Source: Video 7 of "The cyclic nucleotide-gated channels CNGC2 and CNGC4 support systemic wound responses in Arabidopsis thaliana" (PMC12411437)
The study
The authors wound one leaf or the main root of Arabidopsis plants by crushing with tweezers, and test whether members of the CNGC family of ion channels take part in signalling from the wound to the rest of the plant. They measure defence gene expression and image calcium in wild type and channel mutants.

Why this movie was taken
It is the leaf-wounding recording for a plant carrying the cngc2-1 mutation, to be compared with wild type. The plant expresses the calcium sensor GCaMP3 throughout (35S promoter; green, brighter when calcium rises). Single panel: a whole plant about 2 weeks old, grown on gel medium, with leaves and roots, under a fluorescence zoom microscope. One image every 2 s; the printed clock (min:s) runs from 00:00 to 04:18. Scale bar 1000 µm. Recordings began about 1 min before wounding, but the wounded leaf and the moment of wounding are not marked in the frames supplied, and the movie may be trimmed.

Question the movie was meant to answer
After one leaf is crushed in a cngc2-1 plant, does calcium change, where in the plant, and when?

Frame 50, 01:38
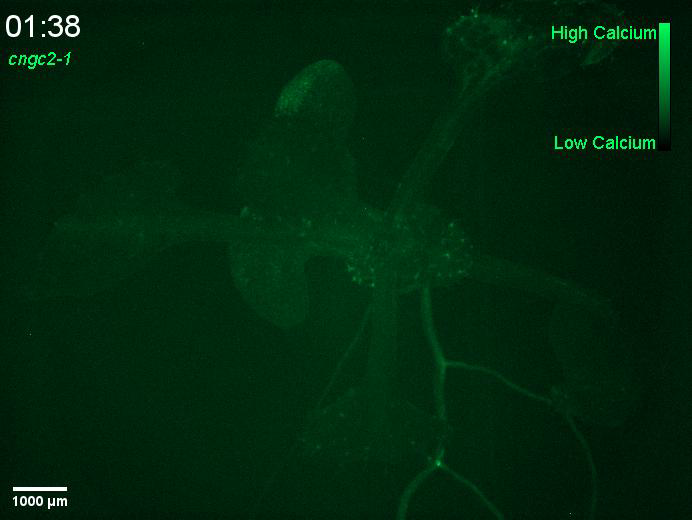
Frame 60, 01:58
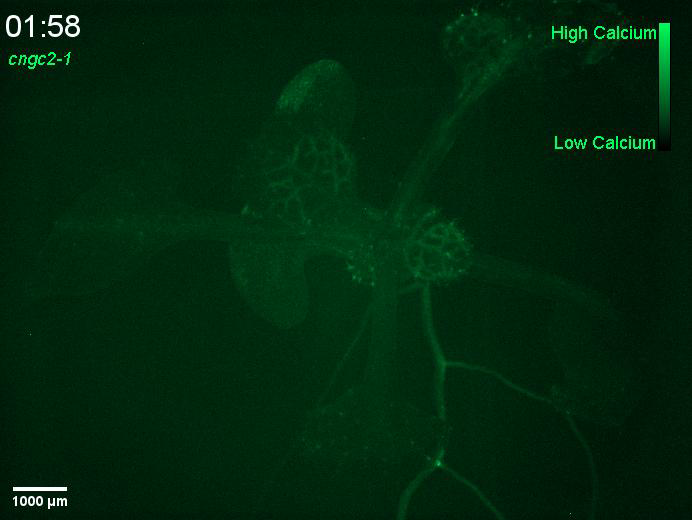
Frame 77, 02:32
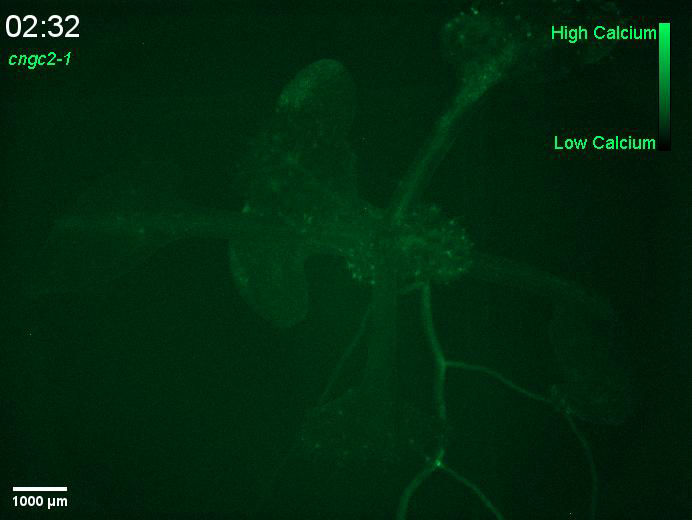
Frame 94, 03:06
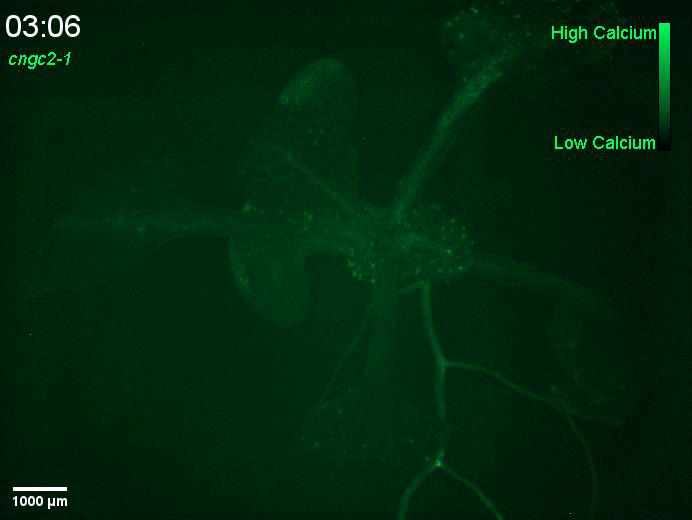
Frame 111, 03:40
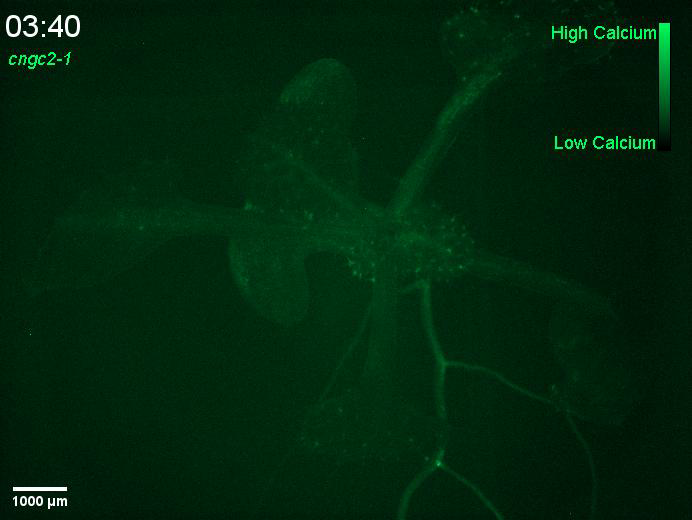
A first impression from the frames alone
The minor veins brighten first and the midvein becomes distinct only as they fade. Frames: around 01:56 to 02:04 GCaMP3 marks closed loops of smaller veins, reaching the margin, with no distinct midvein joining them to the shoot. The midvein becomes a clear line only from about 02:26 and then stays visible while the loops are dark. Knowledge: a signal entering through the petiole would be expected to light the midvein before the minor veins. Inference: the messenger may pass through the midvein without raising calcium there, with minor-vein cells being more sensitive. Midvein cells would then respond on a slower, separate programme, perhaps to solutes returning from the blade. A deep midvein masked by brighter overlying tissue is the main alternative.

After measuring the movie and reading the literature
Leaf midvein joins the calcium wave, then lingers
When another leaf of this mutant plant is crushed, the main vein of an uninjured leaf starts its calcium rise with the small veins, more dimly and a second or two slower, and looks much later only because it stays bright after they go dark.

First, what went against me: in the second leaf of this plant the central vein really is late by 4-7 s at half-maximum, and depth-resolved imaging, the decisive test of a hidden midvein signal, cannot be run here.

One leaf of a cngc2-1 plant is crushed at about 1:00 (focus jump f30-34). About 45-50 s later a net of small veins lights up in the broader unwounded leaf, and also in a smaller leaf on the right. The first reader saw the net fade and a clean midvein remain, and inferred that the messenger had crossed the midvein without raising calcium there.

The visible succession is real, but in the named leaf the midvein was not dark beforehand. The leaf drifts; followed with a tracked perpendicular kymograph, the outer two thirds of the midvein brighten with the net. Onset is f54 for both, and f53 after subtracting flanking haze. At half-maximum the midvein trails by about one frame, 1.5-2.5 s. The difference is mainly size and duration: the early rise is 9.7 grey levels against 16.8, but at f90-100 the midvein keeps 78% and the loops 5%. Less favourable: ridge contrast in the tip third alone passes threshold at f58, and the basal third is weak early and grows late.

In the smaller leaf the central streak starts at f54 and the loops at f50-52, and added noise does not explain it. So the central vein trails at half-maximum in 2 of 2 leaves of one plant.

Other movies do not repeat that order: minor-veins-first in 0 of 5 opened. The midvein leads at half-maximum in 4 of 4 measured leaves: by about 3 frames in wild type after leaf wounding, about 5 in the wild-type close-up, 2.5 in the cngc2-1 close-up and 1 in cngc4-1. It outlasts the loops in 4 of 4, weakly in wild-type Video 1, and is therefore not special to cngc2-1.

The simplest account is one vascular wave including the midvein, with smaller early and longer late signals there. Why is untested. A midvein bypass or returning solute is not needed in the named leaf; a margin-to-mid order remains possible in the small leaf.

The paper's Figure 3A shows this recording, Figure 6A shows late midveins in wild type, and Supplementary Figure 10A plots slow midrib decay after root wounding; none compares onset by vein order. PMC11850895 already reports wound waves running in both directions. What is left as new is a one-plant hint that the midvein lead is lost. I score it low.

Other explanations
1. Midvein bypassed without calcium, then a separate late programme (first reader): about 8%. For: lag in the small leaf, late basal third, growing late phase. Against: early rise in the named leaf at loop onset; no reversal in 4 other leaves measured.
2. Real margin-to-mid order in this plant, as PMC11850895 reports for glutathione and for part of wound waves: about 15%. For: distal loops precede the central streak by 4-5 s in the small leaf. Against: in the named leaf no inward front is seen. This would be a known kind.
3. The early midvein signal is only loop haze and the true midvein is late: about 7%. For: low-zoom wide-field blur; tip-third ridge onset f58. Against: flank-subtracted ridge over the outer two thirds has onset f53 and is visible as a line by f58-59.
4. Drift or focus makes the late line: rejected as sole cause, since the tracked ridge persists and other movies show it too; part of its late sharpening could still be leaf movement.

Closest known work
Nearest: PMC11850895 (Nat Commun 2025, passages opened). Wound-triggered waves in systemic leaves run both mid-to-marginal and marginal-to-mid; glutathione waves marginal-to-mid. This covers the idea that the midvein need not lead. Left as new: only that it may happen in cngc2-1 after leaf wounding (2 leaves, 1 plant).
PMC12411437 (source, opened in part): same recording; slow midrib decay plotted after root wounding (S10A) and visible in Fig 6A; no timing by vein order found.
PMC9586480 (passages): fast vascular wave, then slower distal wave out of veins; vein orders not compared in what I read.
PMC12054841 (passages): theory, xylem pressure equilibrates in about 100 microseconds, tissue responds nearly simultaneously; would fit near-synchronous veins.
PMC10975207 (passages): 10 s aequorin exposures; not informative on vein order.

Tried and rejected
Fixed midvein line: falsely late ridge because the leaf drifts; replaced by a tracked line. First Video 12 midvein region misplaced; numbers discarded and redone. Lag as poor signal-to-noise: tested by rescaling the loop trace with noise; not enough in either leaf. Selection bias of the small-leaf streak: a fixed box gave the same timing. Basal-third half-maximum too noisy to use.

